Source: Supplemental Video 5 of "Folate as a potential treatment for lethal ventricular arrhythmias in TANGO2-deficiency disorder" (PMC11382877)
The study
The authors make heart muscle cells (cardiomyocytes) in culture from induced pluripotent stem cells of two patients with TANGO2-deficiency disorder, a recessive disease with episodic cardiac arrhythmias. They compare them with matched control cells of the same genetic background and test vitamins on them.

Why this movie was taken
It is part of the basic description of the cell lines, filmed either after differentiation before replating, or after replating. This one shows TAN002 cells after replating. TAN002 comes from a male patient homozygous for the TANGO2 variant G154R; these cells are not gene-corrected, and no drug or virus is mentioned for this movie. One greyscale transmitted-light view (it looks like phase contrast; the method is not stated), with no fluorescent marker, between black side bars. No clock, scale bar or label is visible in the first and last frames; frame interval, real duration and cell age are not stated. About 412 of the 937 frames are distinct, so many are repeats.

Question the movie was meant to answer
What do the replated cells look like, and do they show any movement over time; if so, where and with what timing?

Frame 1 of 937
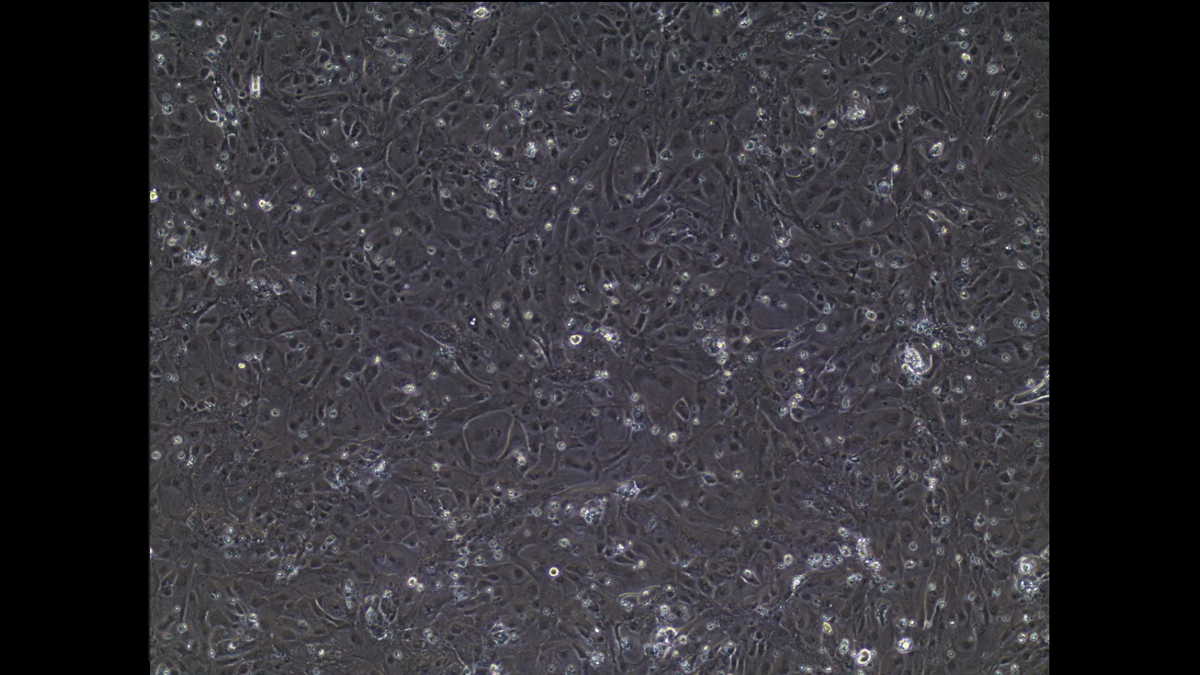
The patient's replated cells have re-attached and spread into a nearly confluent sheet, where flat polygonal cells and elongated ones press against each other, some broad and thin enough to show dark nuclei. Small rounded, phase-bright bodies lie scattered over the sheet and collect in clumps; they are probably dead or poorly attached cells left from dissociation, since replating breaks the cell contacts and not every cell survives. The variety of shapes suggests a mixed culture, but without a marker I cannot say which cells are cardiomyocytes and which are stromal-like.

In iPSC-derived cardiomyocytes generally, spontaneous depolarisation opens L-type calcium channels, the entering calcium releases more from the sarcoplasmic reticulum, and myosin then pulls on actin until calcium is pumped away. Gap junctions pass the depolarisation on, so a well-connected sheet twitches together, while poorly connected patches beat on their own rhythms. TANGO2's role is still debated, with links to lipid metabolism and membrane trafficking, and its loss causes episodic arrhythmia in patients.

The movie therefore asks whether these uncorrected G154R cells contract after replating, and whether they do so together. A single frame cannot show contraction; the test will be brief, repeated displacement of cells and the debris riding on them.

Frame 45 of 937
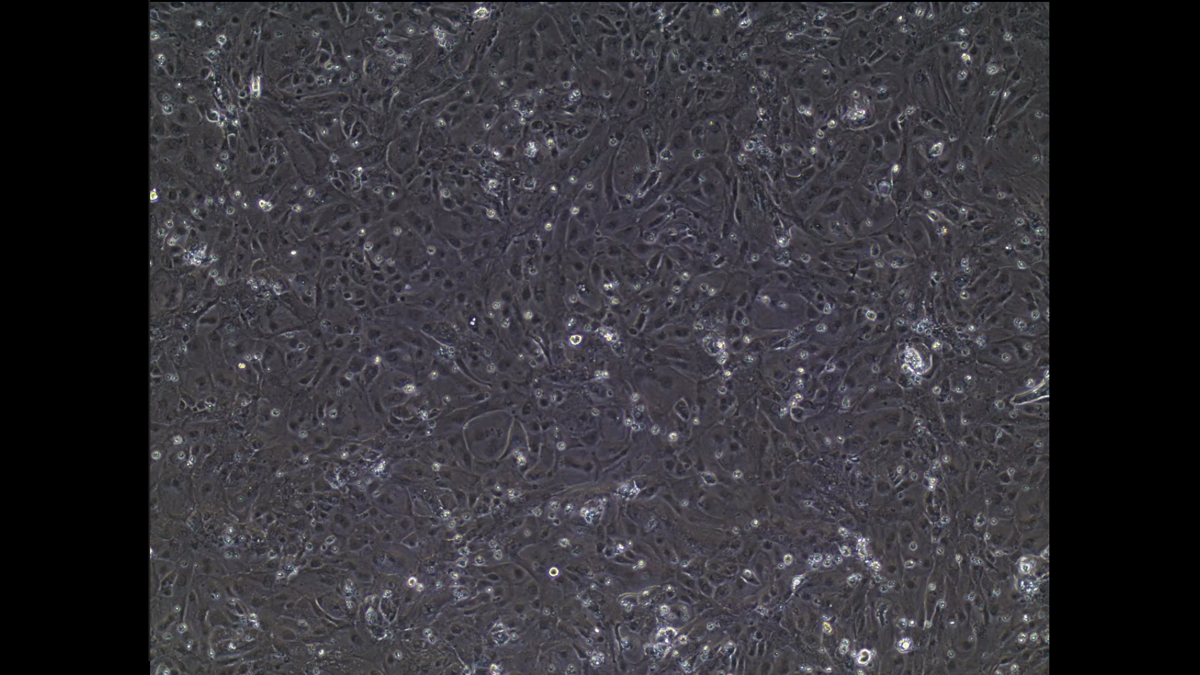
The patient's sheet rests through most of this interval: the spread cells keep their outlines and contacts, and most rounded bodies stay stuck to the cells beneath, so they can serve as tracers of a pull. A few loose bodies creep slowly and steadily on their own, probably carried by the medium, and should not be read as contraction.

The stillness is not complete. A spot in the string of bodies below the large clump shifts briefly around frame 31, and a small patch above the string changes slightly over the last thirty frames, so single cells may be twitching out of step with their neighbours. From frame 41 the cells along one edge of the field begin to shift together while the rest of the sheet is still at rest. That looks like the first step of a beat. It need not mark where the beat starts, because a camera that reads the image line by line could make one edge appear to lead.

In resting cardiomyocytes cytosolic calcium is low and few myosin heads pull on actin, so a long quiet phase is what a slowly beating sheet should show.

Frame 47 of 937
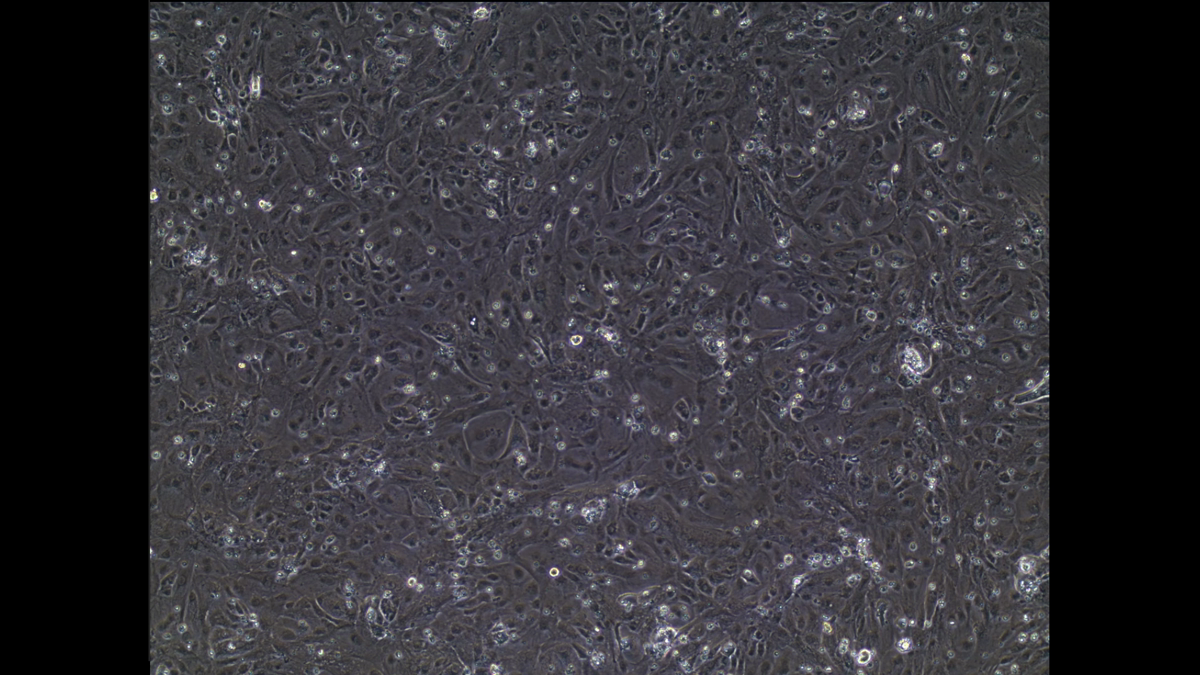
The patient's sheet beats. Within this two-frame step cells all over the field shift together and reach most of their full displacement, so cardiomyocytes are present, excited and strong enough to deform the layer. The calcium rise that would switch myosin on is known from other work and is not seen here.

The movement is small, about a tenth of a nuclear width in the fastest bodies and much less in most cells, which is why it can pass for a sharpening of the picture. It is real shortening and stretching, because neighbouring regions move in different directions and the average over the field is close to zero, which neither a knock to the dish nor a change of focus would give. Some bodies are pulled clearly while the broad polygonal cell and the large clump hardly move, so these are probably passive, firmly anchored, or pulled equally from several sides.

The whole field joins within about one step, which suggests that the patches are coupled. Repeated frames hide the true speed of shortening and any wave crossing the sheet.

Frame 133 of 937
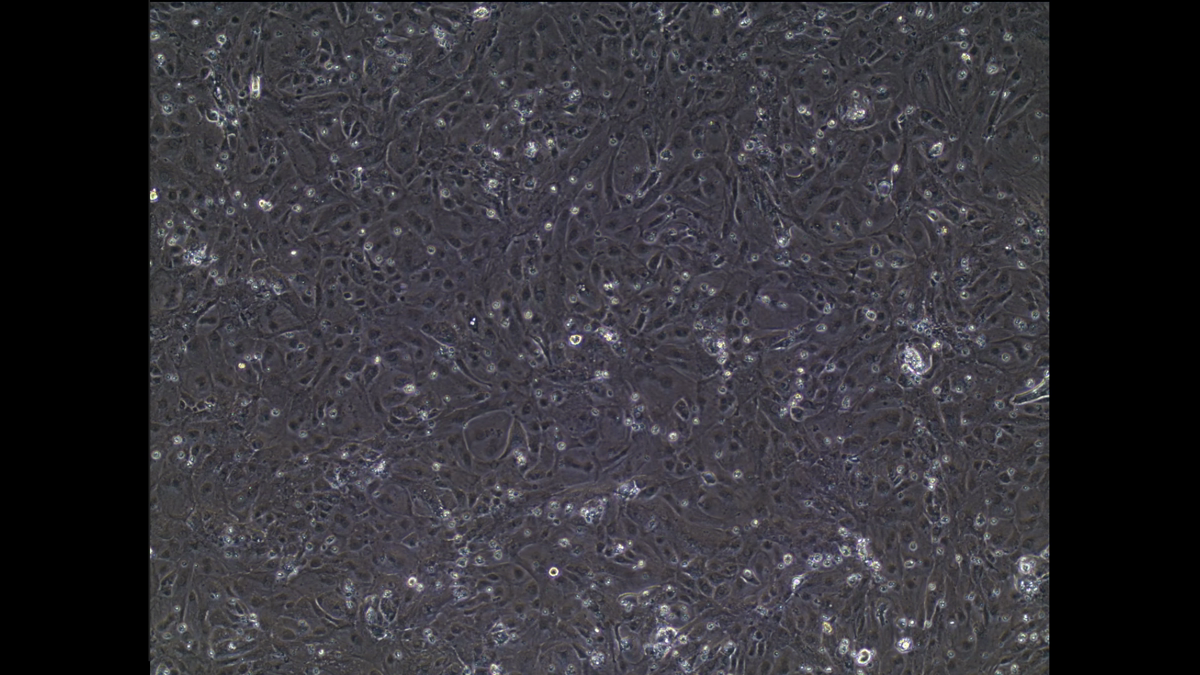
The patient's sheet completes its first beat and relaxes. The cells gain a little more displacement and hold it until about frame 59, then relax in two stages: the pattern of the peak is largely lost by about frame 71, while a different pattern of smaller shifts fades slowly and is nearly gone by about frame 120. The sheet returns to its starting arrangement, so this is contraction and not crawling.

The change of pattern means that regions do not relax together; some probably let go early and are stretched by neighbours still shortened. Fast and slow relaxation phases have been described in other iPSC-cardiomyocyte sheets, with the slow phase tentatively linked to calcium leaving through the sodium-calcium exchanger (PMC7511828). This movie cannot test that.

From about frame 121, when most of the sheet is already quiet, one small group of cells far from the large clump shifts again on its own. That suggests a local contraction that does not spread, perhaps a weakly coupled cell. Its cause, including any part played by G154R, is open.

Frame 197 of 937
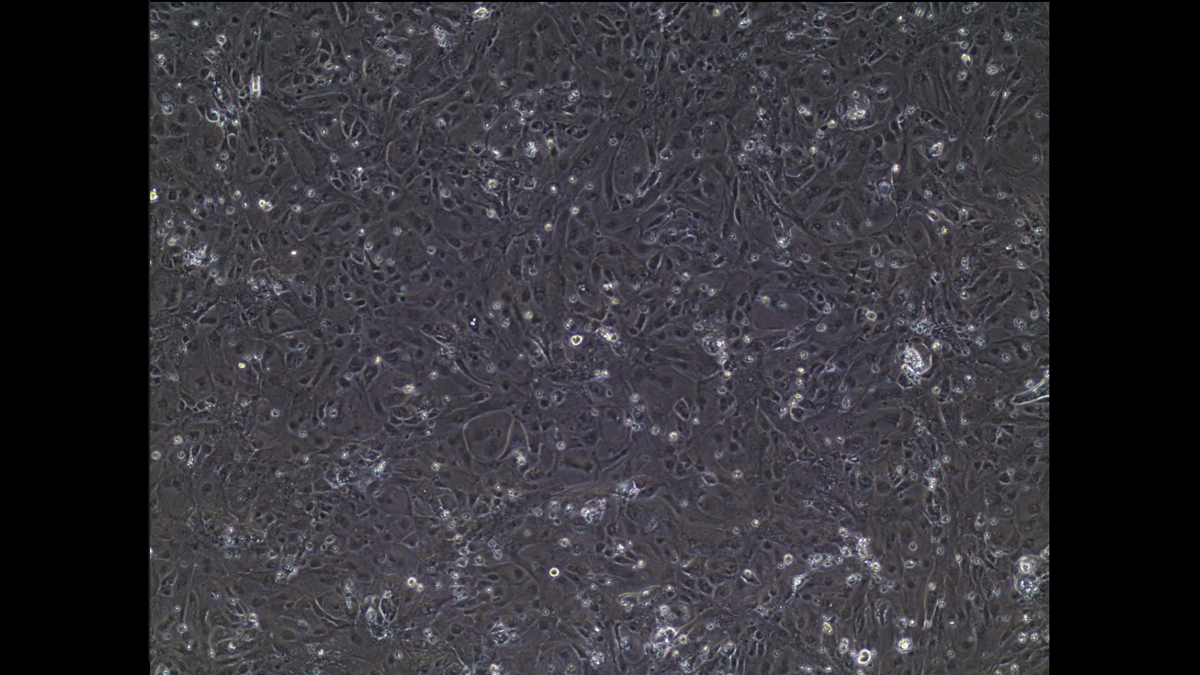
The patient's sheet rests and then beats a second time. Most cells lie still until about frame 187, then the field shifts from frame 189 and reaches about nine tenths of full displacement by frame 197, about 150 frames after the first beat. The cells and attached bodies move in nearly the same directions and by nearly the same amounts as before, as expected if the same cardiomyocytes shorten against the same anchors.

The long rest fits a slow spontaneous rhythm, in which a pacemaker-like cell must drift back to threshold before the next beat. The frames do not show which cell leads, and without real time the interval cannot be turned into a rate.

Two local movements break the rest. A spot in the string of bodies below the large clump twitches around frame 145, and the small patch above it shifts gradually from about frame 169. Neither spreads, so they are probably single cells active between beats; whether by a local calcium release or weak coupling is a guess.

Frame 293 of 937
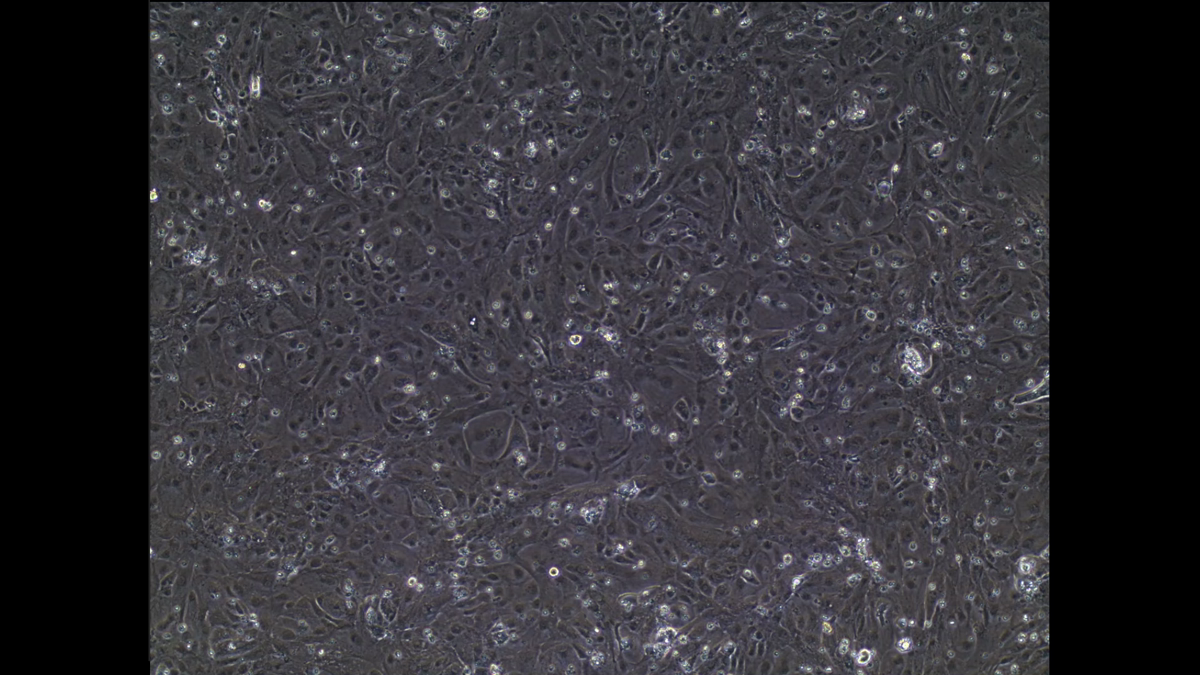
The patient's sheet finishes its second beat and returns to rest. The cells hold their peak displacement until about frame 209, lose most of the peak pattern by about frame 219, then recover slowly in a different pattern until about frame 270, with little movement afterwards.

This repeats the two-stage relaxation of the first beat, so it is a property of this sheet and not a chance fluctuation. Contraction and relaxation together fill roughly half of the interval between beats. A region that stays displaced after its neighbours have let go may still be pulling, with slower calcium removal or slower cross-bridge release, or may simply be dragged by others; displacement alone cannot separate these.

The large clump and the broad polygonal cell barely move, while other bodies shift clearly and come back. Contacts and attachment survive each pull, so the sheet recovers elastically.

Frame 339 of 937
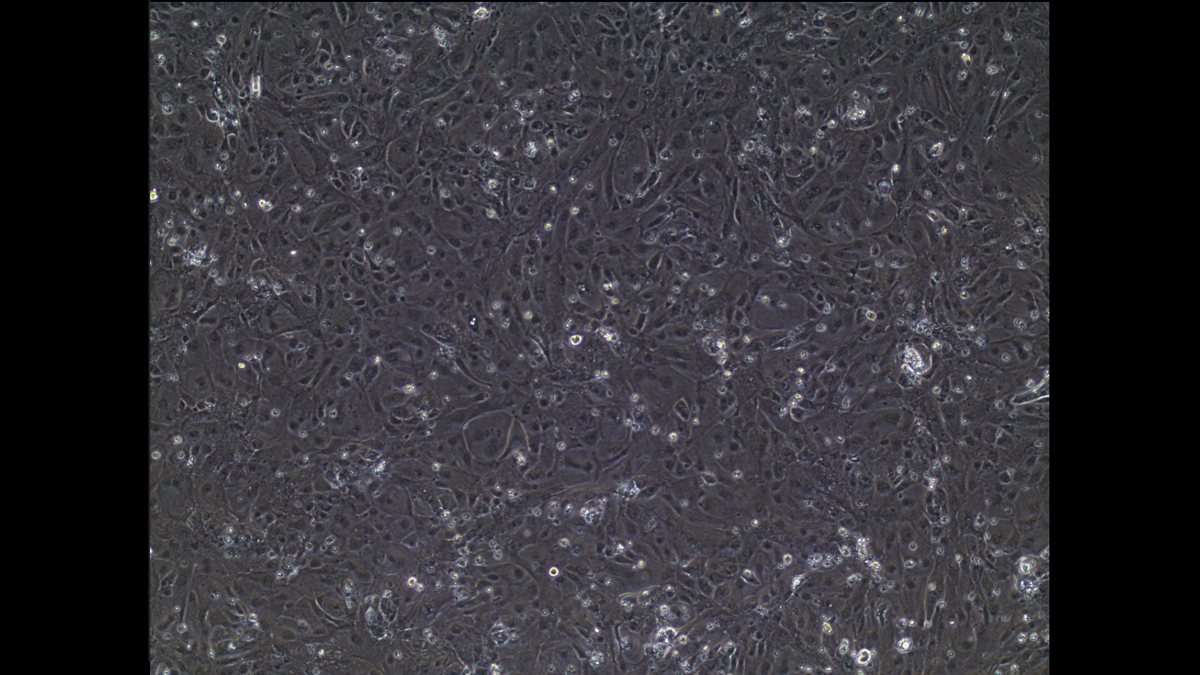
The patient's sheet is near the end of its rest and a third beat is starting. Most cells lie still until about frame 337; at frame 339 part of the field already shows a fraction of the beat's displacement, largest along the same edge as before. That repeat could mark the side from which excitation arrives, but line-by-line camera read-out could give the same order.

Before that, two small places move alone. The spot in the string of bodies below the large clump twitches near frames 307 to 315, and the small patch above it shifts from about frame 307 to 331. Both were active late in the previous rest too, so these may be cells with their own excitability, poorly coupled to the sheet. Loose bodies that creep steadily are drifting and are a separate matter.

Most of the sheet stays relaxed during these local twitches, which suggests that they do not excite enough neighbours to trigger a beat. Their link to G154R is untested.

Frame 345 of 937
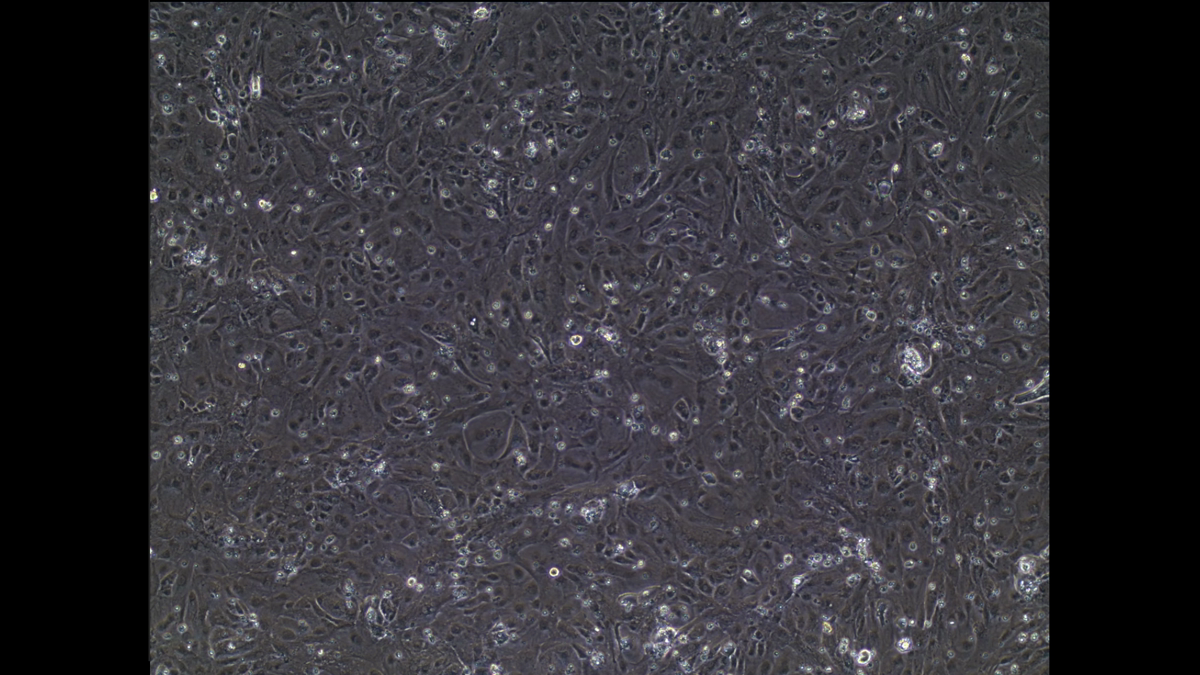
The patient's sheet makes its third beat. Over this short step the displacement spreads from part of the field to all of it and reaches more than nine tenths of its full size. It comes about 148 frames after the second beat, which itself came about 150 after the first, so the rhythm looks regular so far.

The same bodies are pulled in the same directions as before, some by about a tenth of a nuclear width, while the broad polygonal cell, its wedge-shaped neighbour and the large clump hardly move. The broad cell is therefore a poor place to judge beating: it may be a non-muscle cell, or lie where opposing pulls cancel.

Almost the whole field joins within a few frames, so excitation probably passes readily between the contractile patches, although the movie does not show voltage, calcium or gap junctions. The regularity gives no sign of arrhythmia in the beats seen so far, which are too few to exclude one.

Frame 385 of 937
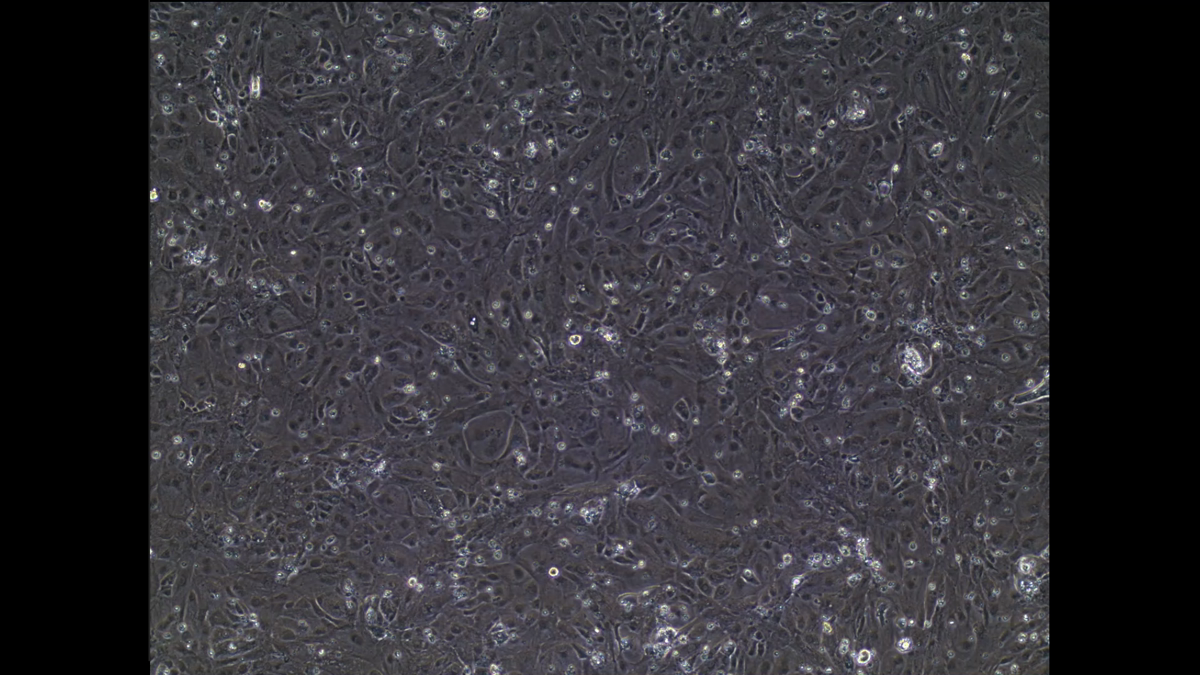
The patient's sheet holds its third contraction until about frame 357 and then relaxes in the same two stages. Nearly all of the peak pattern is gone by about frame 367, but many cells remain shifted in a second pattern, and at frame 385 roughly two thirds of the typical peak displacement is still present.

The early drop probably marks the moment when many cardiomyocytes release tension, and the slow tail the cells that stay active longer or passive ones recoiling. Because the residual shifts point in other directions than those at the peak, the sheet is being redistributed and not simply unloaded everywhere at once.

Such uneven relaxation can arise without disease, from patches of different maturity or from stromal-like cells mixed among cardiomyocytes. It cannot be assigned to G154R from this culture alone. The attached bodies stay in place on the cells, so the pull does not strip anything from the layer.

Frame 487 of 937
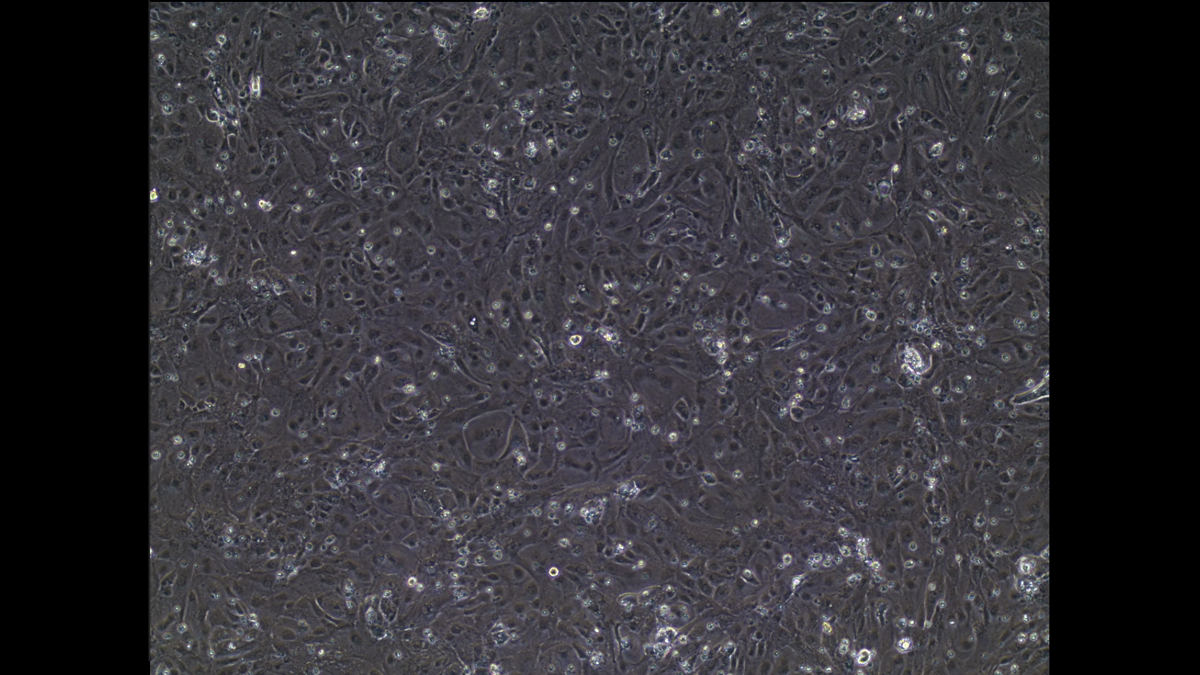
The patient's sheet finishes relaxing and rests until the fourth beat begins. The remaining shifts fade by about frame 415, most cells then lie still for some seventy frames, and at frame 487 the cells along one edge of the field start to move while the far side is still at rest.

The resting arrangement is the same as before each earlier beat, so there is no lasting contracture: cross-bridges release fully enough for the layer to recoil, and adhesion holds. The large clump moves little in any beat, so its stillness says little about the cells elsewhere.

The spot in the string of bodies is quiet during this rest, unlike the earlier ones, while the small patch above it shifts from about frame 445 and again near frame 469. Local activity between beats is therefore variable from spot to spot. It stays confined, probably because the active cells excite too few neighbours or are coupled too weakly.

